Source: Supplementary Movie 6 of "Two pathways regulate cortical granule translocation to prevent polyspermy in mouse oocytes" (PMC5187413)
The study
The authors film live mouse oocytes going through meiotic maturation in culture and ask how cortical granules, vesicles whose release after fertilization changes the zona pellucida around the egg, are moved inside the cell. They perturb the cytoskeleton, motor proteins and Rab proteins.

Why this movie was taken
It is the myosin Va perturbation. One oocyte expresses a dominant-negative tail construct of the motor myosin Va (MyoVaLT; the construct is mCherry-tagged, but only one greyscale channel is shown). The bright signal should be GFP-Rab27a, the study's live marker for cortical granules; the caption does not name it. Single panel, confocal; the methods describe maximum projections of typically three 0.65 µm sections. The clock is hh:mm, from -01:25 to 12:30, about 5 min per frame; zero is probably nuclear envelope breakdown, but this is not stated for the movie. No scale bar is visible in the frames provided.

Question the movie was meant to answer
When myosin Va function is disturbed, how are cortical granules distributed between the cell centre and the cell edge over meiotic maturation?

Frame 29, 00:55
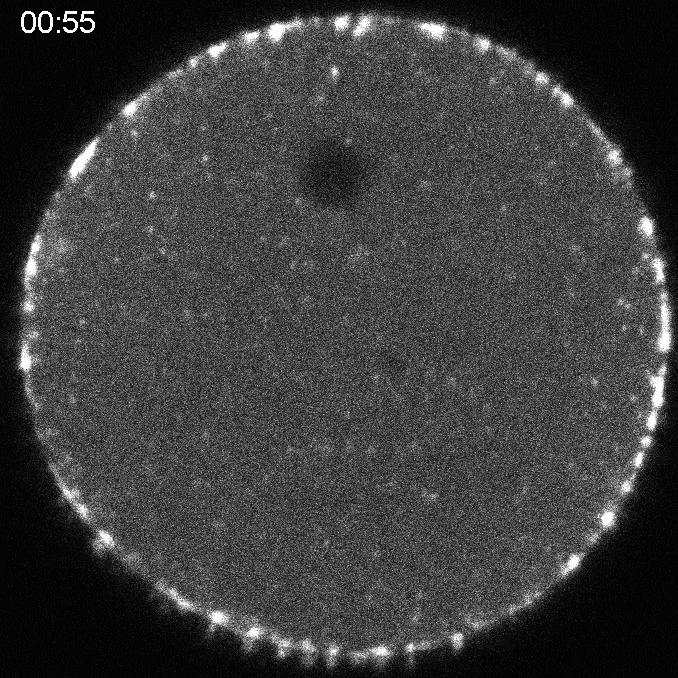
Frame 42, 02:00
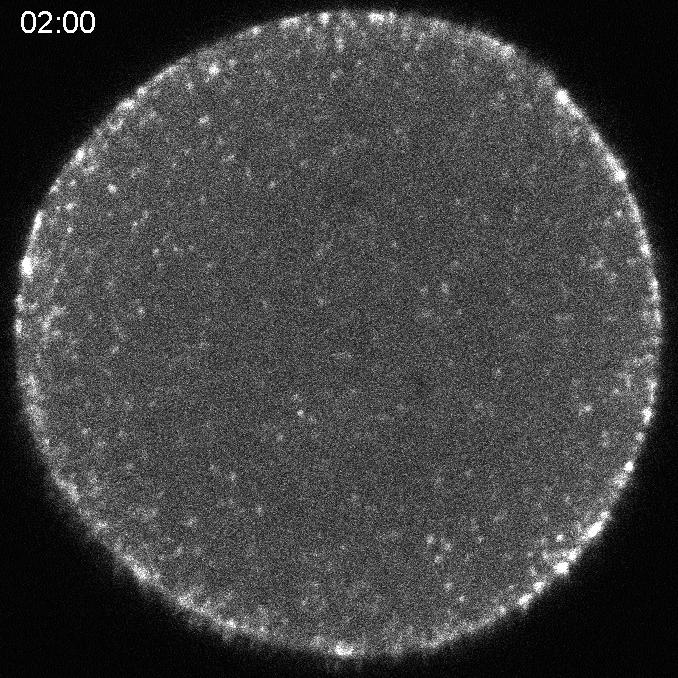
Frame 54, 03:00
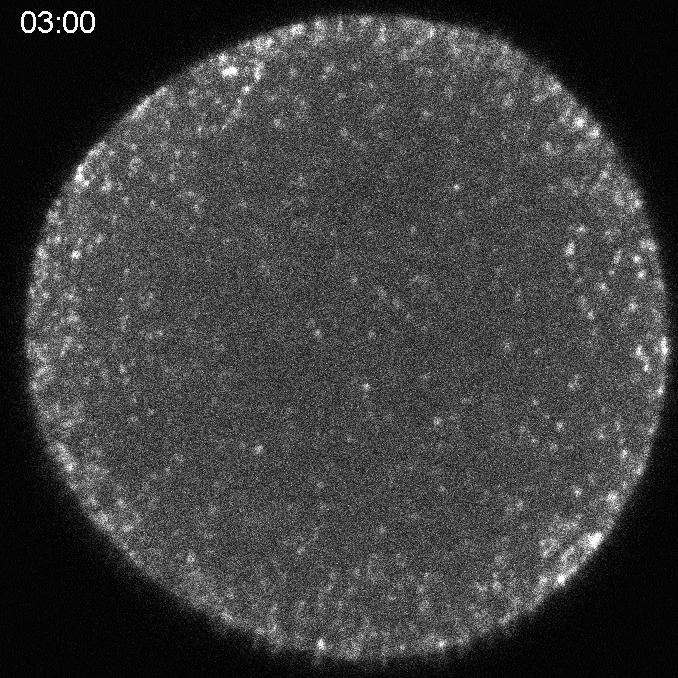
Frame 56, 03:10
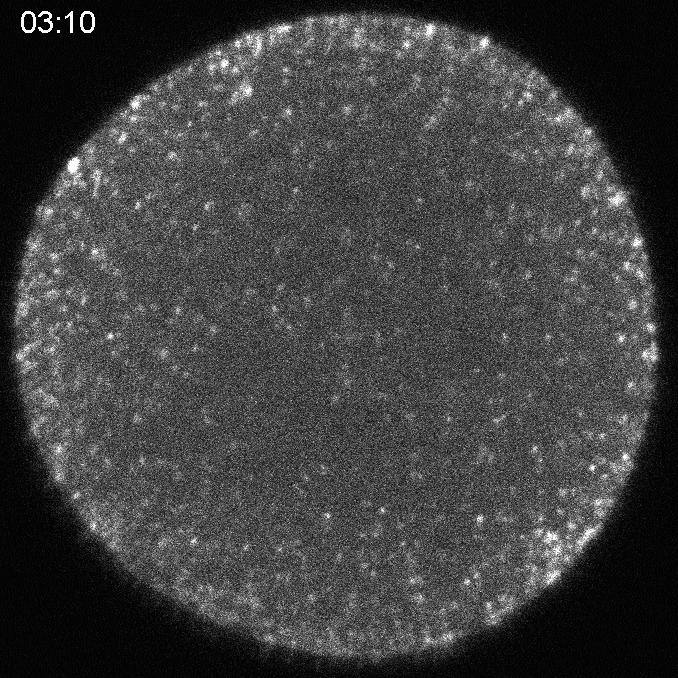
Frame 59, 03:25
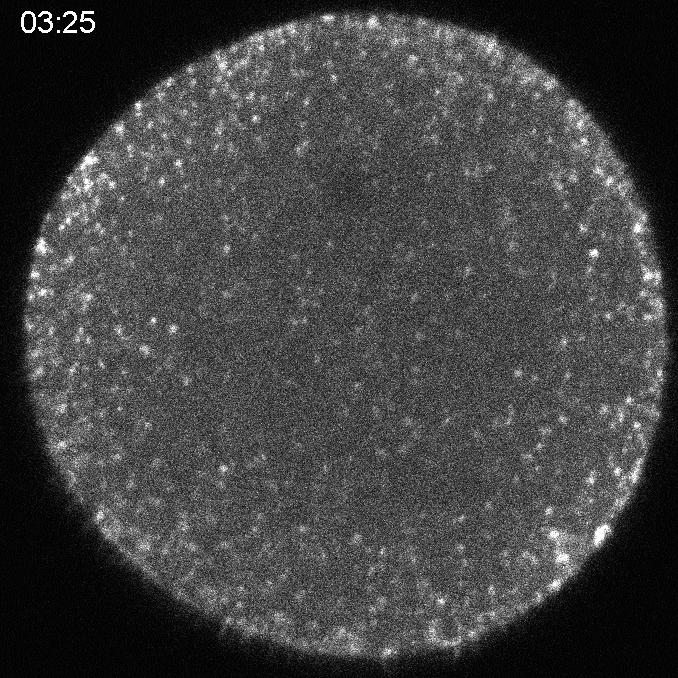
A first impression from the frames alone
Cortical hold on granules fails only about 1.5 h after presumed envelope breakdown, although the tail is presumably present from the start. Frames: the GFP-Rab27a rim is tight and still strong at 00:55 and 01:20. At 01:45 puncta appear beneath it, and by 03:00 a broad band has replaced much of the rim. A steady dominant-negative block of delivery or anchoring does not by itself predict a stable, strengthening rim followed by a sudden onset of loss. Inference: docking before and just after envelope breakdown may not depend on myosin Va. A maturation switch (rising Cdk1 activity, cortical actin remodelling) could then release granules or change their tether, so that myosin Va becomes the main retention link. Simpler alternatives are tail protein crossing a threshold at that time, or a focus change, since the oil droplet fades from view around then.

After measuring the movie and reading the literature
Egg granules leave cell edge after a delay
In one filmed mouse egg cell carrying a blocking piece of the motor myosin Va, granules crowd at the cell edge and start to leave it about one to one and a half hours after the nucleus breaks down; the original paper describes this and plots a matching average for 16 cells.

What is missing comes first. Nothing here tests why the granules leave when they do: tail level is not shown, no oocyte is held in prophase with the tail, and no second tail movie was available. Myosin Va siRNA in the paper does not reproduce the sequence.

What is seen, in 1 of 1 MyoVaLT oocyte: almost all resolvable granule signal sits at the edge before and just after clock zero, and the edge brightens until about 00:50. Loss starts at 62-78 min by fit; by 03:05 rim share has fallen from 90% to 49% while a layer beneath fills. The loss is gradual and uneven around the cortex, whereas clumps along the rim break up between about 80 and 125 min. Flat cytoplasm, background and halo and a 3% change in section area argue against focus, bleaching or scaling.

Of five other movies, four gain rim share over the same hours: control, nocodazole, Rab11aS25N and Fmn2-/-. Cytochalasin D goes partly the other way: its sub-rim band doubles and rim share falls from 0.32 to 0.20, though its absolute rim stays about flat. Some inward spread may therefore follow actin disturbance in general.

The reader treats the early rim as normal docking that does not need myosin Va. The early rim in this oocyte is stronger than in the other movies, and the paper says that MyoVaLT first clusters granules at the membrane. With siRNA there is no significant change before NEBD, and cortex signal tends lower. Together these suggest that the early rim is an effect of the tail (inferred, about 75%). Against this, one control oocyte in Supplementary Fig. 2b also has a strong early rim, and the cortex error bars in Fig. 5a are wide and partly overlap control. Early independence from myosin Va is neither shown nor excluded.

The paper already reports the event: clustering, then release 'shortly after NEBD' with retrograde movement, an inward-moving granule (Supplementary Fig. 4), and time courses for 16 oocytes in which centre number is lowest near 0.5 h and climbs steeply from about 1.25-1.5 h (by eye). It does not explain the lag. A maturation-timed change is somewhat favoured, but tail build-up is not excluded. Insulin cells show a Rab27 granule hold that does not need myosin Va (PMC5496739), which makes a change of tether plausible without testing it. The finding is real and in the source paper, so I score it low.

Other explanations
1) Tail protein crosses a threshold near 1-1.5 h. For: tail level not shown; co-timed with release. Against: distribution already abnormal at -01:25, though a higher dose could act differently. ~30%, not excluded.
2) Granules spread inward by the dynamic actin/Rab11a-myosin Vb system once clumps loosen. For: clump loss and band growth coincide; Rab11a-dependent motion is intact in MyoVaLT. Against: no actin channel; in cytochalasin D, which disrupts actin, the band also rises. ~30% as carrier.
3) M-phase change frees the tail from granules. For: timing only. Against: should restore outward transport, not seen. ~15%.
4) Tail binds dynein light chain and pulls granules inward. For: binding noted by the authors. Against: they discount it from nocodazole in normal oocytes, which does not test the MyoVaLT phase. ~10%.
5) Focus, bleaching or scaling. Against: flat base, background and halo, 3% area change. ~2%.
6) Exocytosis. For: total thresholded signal falls. Against: central counts rise more than fourfold in Fig. 5a. ~3%.
7) General loss of cortical hold when actin or its motors are disturbed, not myosin Va specific. For: weak similar trend in cytochalasin D. Against: 1 movie, absolute rim flat, no early strong rim. ~15%.
Rivals 2-4 and 7 are mechanisms and overlap with the main explanation and with rival 1.

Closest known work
PMC5187413 (opened): the same experiment and two-phase result, plotted against NEBD; it does not explain the lag. Nearest other paper: PMC5496739 (opened by passages): in insulin cells exophilin-8 holds Rab27 granules at the cortex through myosin VIIa, and silencing myosin Va does not change peripheral accumulation; same idea of a hold without myosin Va, different cell, no meiotic timing. PMC4760305 (opened by passages): MyRIP restricts Weibel-Palade bodies mainly through actin; no cell-cycle change. PMC3128265 (opened by passages): Spire/Fmn2 build the oocyte actin network; passages read do not time granule release. PMC4131108 (abstract only): myosin Va and dynamic actin in organelle transport. Left as new: only the unexplained cause of the lag, plus descriptive detail from one oocyte (rim clumps break up over about 45 min, uneven around the cortex).

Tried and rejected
Mean intensity and peak counts by zone were dominated by noise peaks; replaced by thresholded signal and normalised depth profiles, which agree. A check returned no output and was rerun. Positive control for the measure: control movie rim share 0.53 -> 0.92 by about 01:55. Control rim share falls late (0.84 -> 0.36 between frames 118 and 145, near division); different time, not counted as a repeat. Earlier claims withdrawn: that the effect is absent from all other movies (cytochalasin D shows a weak version), that Rab11aS25N and Fmn2-/- only weakly gain rim share (share rises to 0.87 and 0.82; absolute gains are smaller than control), and that the whole NEBD-aligned average is tight (only the centre count is). Literature searches found no open paper testing the lag.

